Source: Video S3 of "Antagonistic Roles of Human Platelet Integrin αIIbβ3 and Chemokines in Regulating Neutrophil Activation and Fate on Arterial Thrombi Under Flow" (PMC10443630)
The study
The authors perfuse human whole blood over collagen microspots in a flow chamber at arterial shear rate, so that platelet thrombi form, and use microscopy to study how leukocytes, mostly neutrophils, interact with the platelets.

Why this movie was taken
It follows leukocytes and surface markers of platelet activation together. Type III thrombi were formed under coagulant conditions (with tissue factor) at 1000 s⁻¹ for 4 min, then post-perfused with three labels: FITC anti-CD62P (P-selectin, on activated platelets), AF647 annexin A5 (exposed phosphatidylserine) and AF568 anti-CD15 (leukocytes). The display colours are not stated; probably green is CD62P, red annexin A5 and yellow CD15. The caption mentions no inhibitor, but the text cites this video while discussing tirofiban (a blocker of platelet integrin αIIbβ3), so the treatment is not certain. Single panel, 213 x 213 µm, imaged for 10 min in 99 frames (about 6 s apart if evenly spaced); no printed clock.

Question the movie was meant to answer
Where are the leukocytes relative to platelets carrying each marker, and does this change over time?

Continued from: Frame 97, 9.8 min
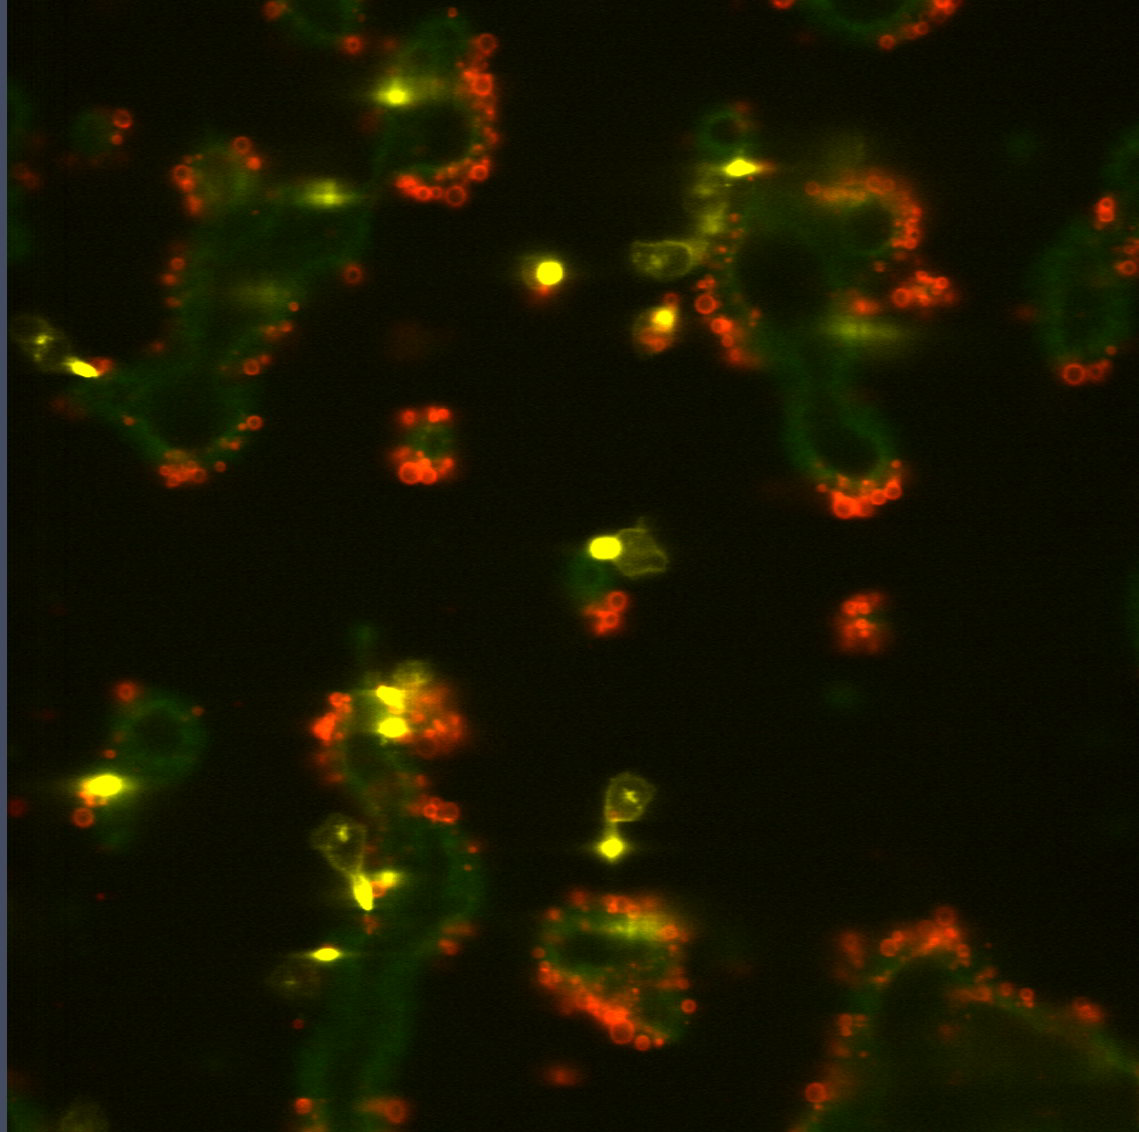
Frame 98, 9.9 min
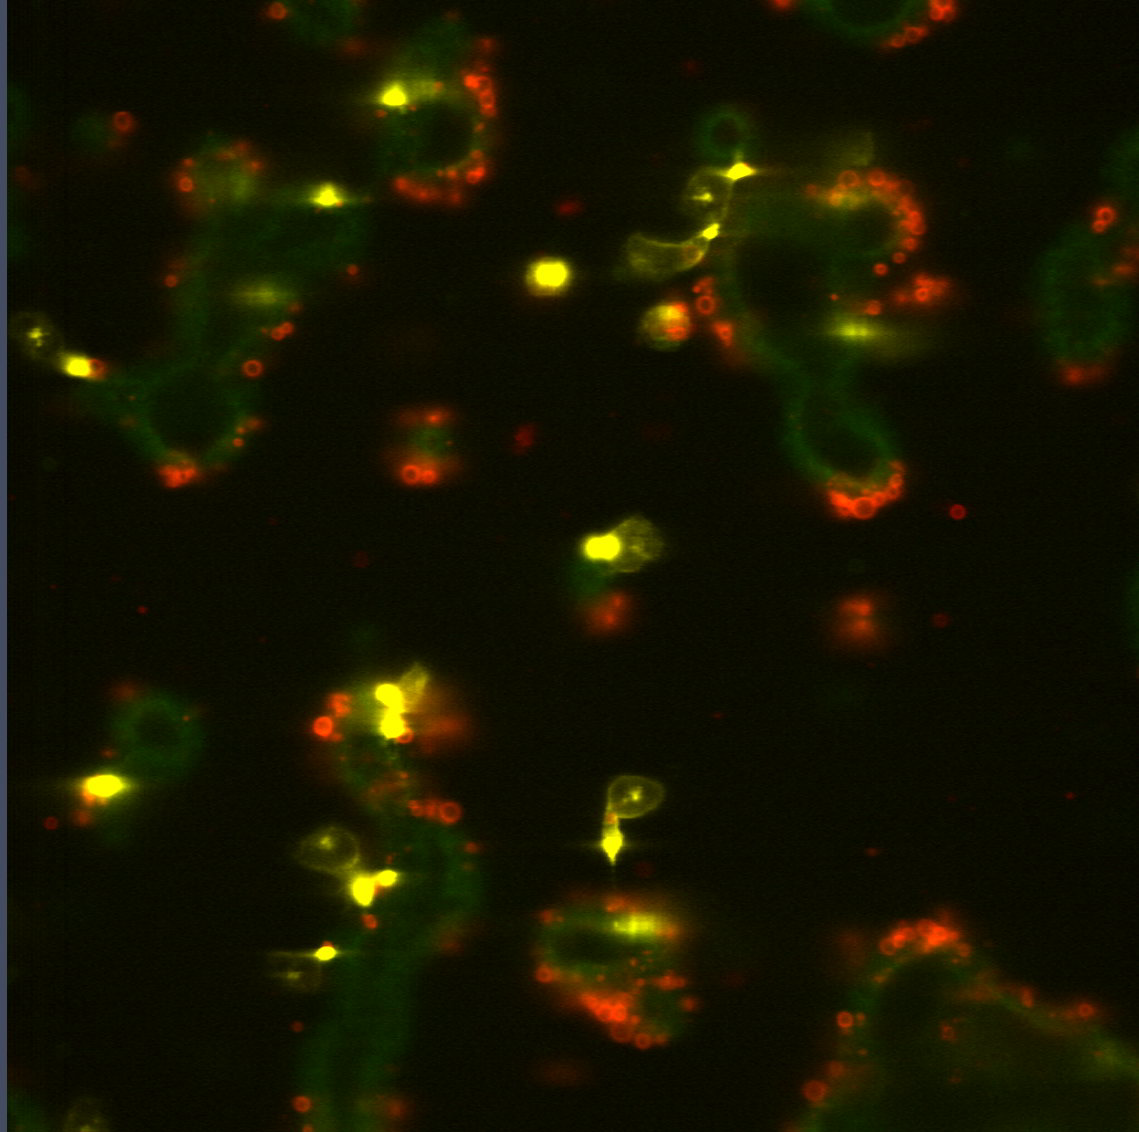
The leukocytes keep their anchors, and the departing cell still appears tied to the lower central thrombus. Its CD15-rich cap stops advancing and tapers toward the margin into a short, faint strand, favouring the remaining membrane tether I had left open. A small annexin A5-positive spot in its neck may be a carried platelet or fragment.

Beside the large right-hand thrombus, the two neighbours now resolve as separate polarized cells, each with its own compact cap and projecting body. The leukocyte carrying procoagulant platelets looks rounder, with its cargo still attached. Platelet rings blur as several bodies sharpen, so refocusing contributes to these shapes.

Many isolated annexin A5-positive particles appear at once between the thrombi. They are probably loose procoagulant platelets or vesicles carried in by fluid movement, or brought into focus; simultaneous new phosphatidylserine exposure is unlikely. The attached P-selectin and annexin A5 regions keep their layout.

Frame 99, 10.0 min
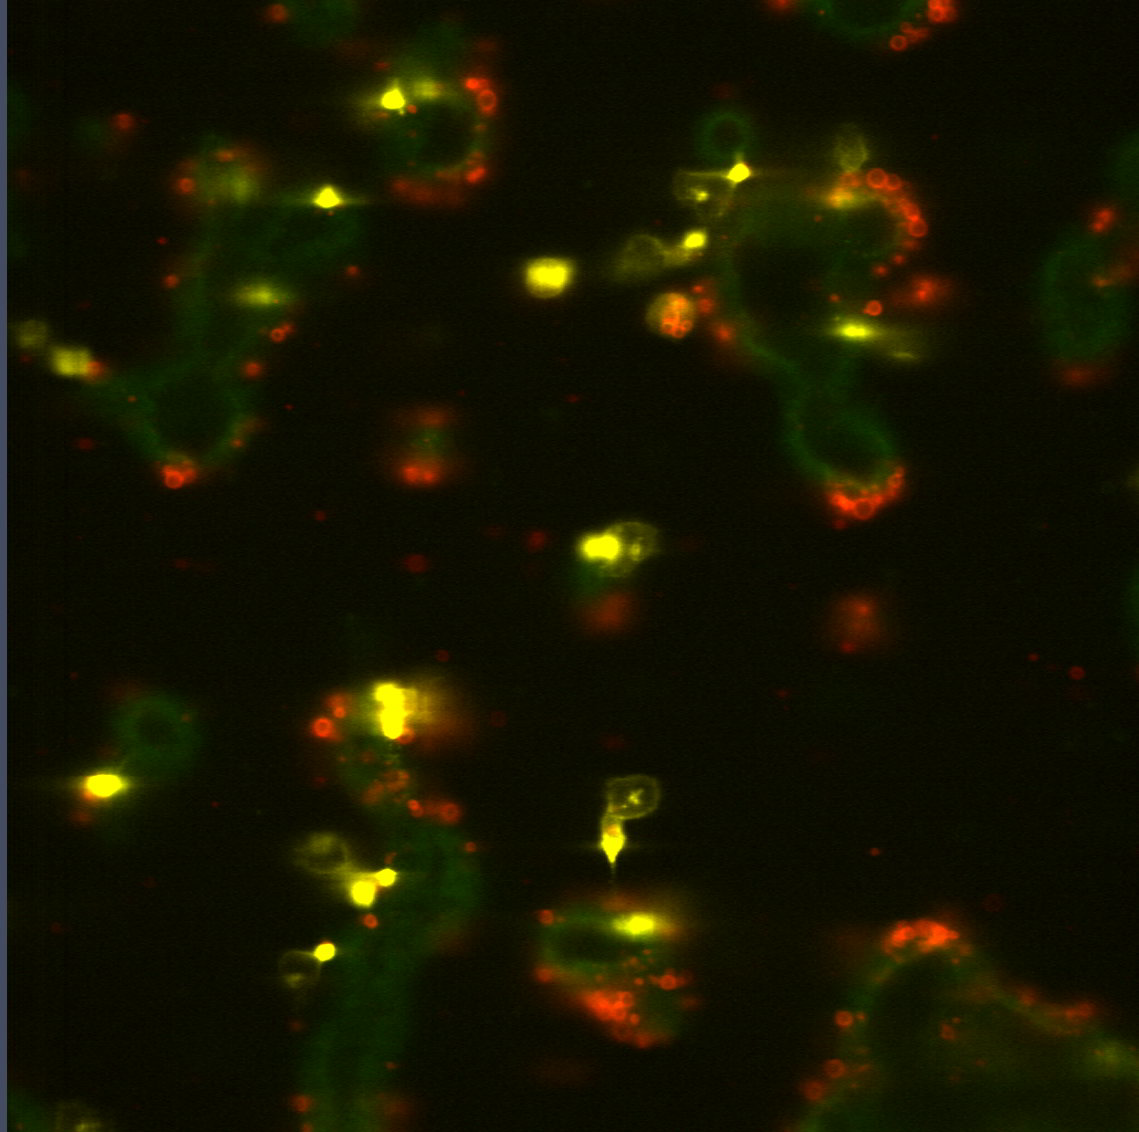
The leukocyte beside the large right-hand thrombus releases its rear. In about 6 s its CD15-rich cap jumps 3–4 µm toward its own body, and the strand joining it to the neighbour's cap is no longer visible. That is faster than the steady crawling seen earlier, so a stretched membrane tether probably broke or slipped and recoiled, helped by rear contraction, although focus was still shifting. The neighbour's cap stays put.

The leukocyte carrying procoagulant platelets keeps its cargo, now resolved as several annexin A5-positive rings over its rounded body. The cell on the lower central thrombus holds position, and a fine strand reaches farther toward the margin, strengthening the tether reading.

Most loose annexin A5-positive particles occupy new positions, which favours fluid transport over refocusing alone.

By the end, most leukocytes remain at platelet margins. The P-selectin and annexin A5 zones keep their arrangement, although the thrombi have compacted, some tips by 5–9 µm since the start. Individual contacts have changed: leukocytes pivot, release and sometimes carry procoagulant platelets, without a visible collective shift to either population.

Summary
Platelets captured on collagen formed thrombi with two zones: P-selectin outlining the aggregates, and round, annexin A5-positive procoagulant platelets clustered at their edges (0.0 min; label assignment probable). The zones kept their arrangement, but the thrombi compacted: free tips of larger ones drew in by about 3–9 µm over the movie while isolated aggregates stayed still. Annexin A5-positive area grew, also at steady focus (about a quarter, 4.4–9.8 min), consistent with continuing phosphatidylserine exposure or labelling. P-selectin signal roughly halved, probably mainly bleaching.

Leukocytes, probably neutrophils, were mostly attached at platelet margins. From about 1–3.4 min their CD15 condensed from the whole outline into caps, usually at the platelet contact. These caps probably mark uropod-like anchors, around which bodies stretched and swung (4–7 min). One excursion from the small aggregate, at about 2 min, left a P-selectin-labelled filament in the gap and was reversed by 3.4 min.

Later, some anchors moved. On the large right-hand thrombus, one leukocyte gathered procoagulant platelets and carried them off the margin (6.6–9.3 min), then shifted partly back. Its neighbour retracted tethered rears (8.8–9.2 and 10.0 min). Another crawled off the lower central thrombus by 9.8 min, apparently with a small annexin A5-positive cargo and still tethered.

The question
The movie answers this partly. Leukocytes lie mainly at thrombus margins, where P-selectin-bearing and annexin A5-positive platelets adjoin. At 4.4 min, 12 of 13 clear CD15 caps lay within 3 µm of P-selectin signal and 10 of 13 within 2 µm of annexin A5 signal; the annexin A5 count was the same at 9.8 min. Some contacts change: the leukocyte at the narrow thrombus's tip moves onto an annexin A5 cluster (5.7–9.3 min), and another carries such platelets away (8.0–10.0 min). I see no collective shift from one population to the other.

More CD15 caps are visible after refocusing at 4.1–4.4 min, but a CD15 haze was there from the start, so most were probably already present. Single-plane proximity cannot identify the adhesive ligand. Tirofiban treatment remains uncertain and there is no comparison here. A related αIIbβ3 blocker, eptifibatide, prevents clot retraction (PMC6972956), so the compaction argues, weakly, against complete blockade.

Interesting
1. CD15 caps form at the rear, usually facing platelets. They may gather adhesion glycoproteins into the anchor. I am confident of the caps, less of their cause: anti-CD15 crosslinking could induce capping. Test with Fab fragments, or a membrane dye plus uropod markers, with and without PSGL-1 or Mac-1 blockade.

2. Leukocytes appear to tow procoagulant platelets (6.6–9.3 min), which could remodel the thrombus edge and relocate coagulant surface. Transport is likely; active pulling is probable for the platelet that left the margin at 8.3–8.5 min, which trailed a stretched tail and then rounded. Test with 3D imaging, tracer beads to exclude flow, and myosin or Mac-1 inhibition.

3. Thin strands keep rears attached while bodies advance, and one rear jumps forward in about 6 s (2.0, 8.0–10.0 min). The first carries P-selectin, so platelets may supply some tethers. Strands are clear; membrane identity and recoil are probable. Test with faster volumetric membrane imaging, and PSGL-1, Mac-1 or myosin inhibition.

4. Thrombi contract beneath the crawling leukocytes. The movement is clear; platelet actomyosin acting through αIIbβ3 is a guess. Test with blebbistatin and with tirofiban against vehicle.

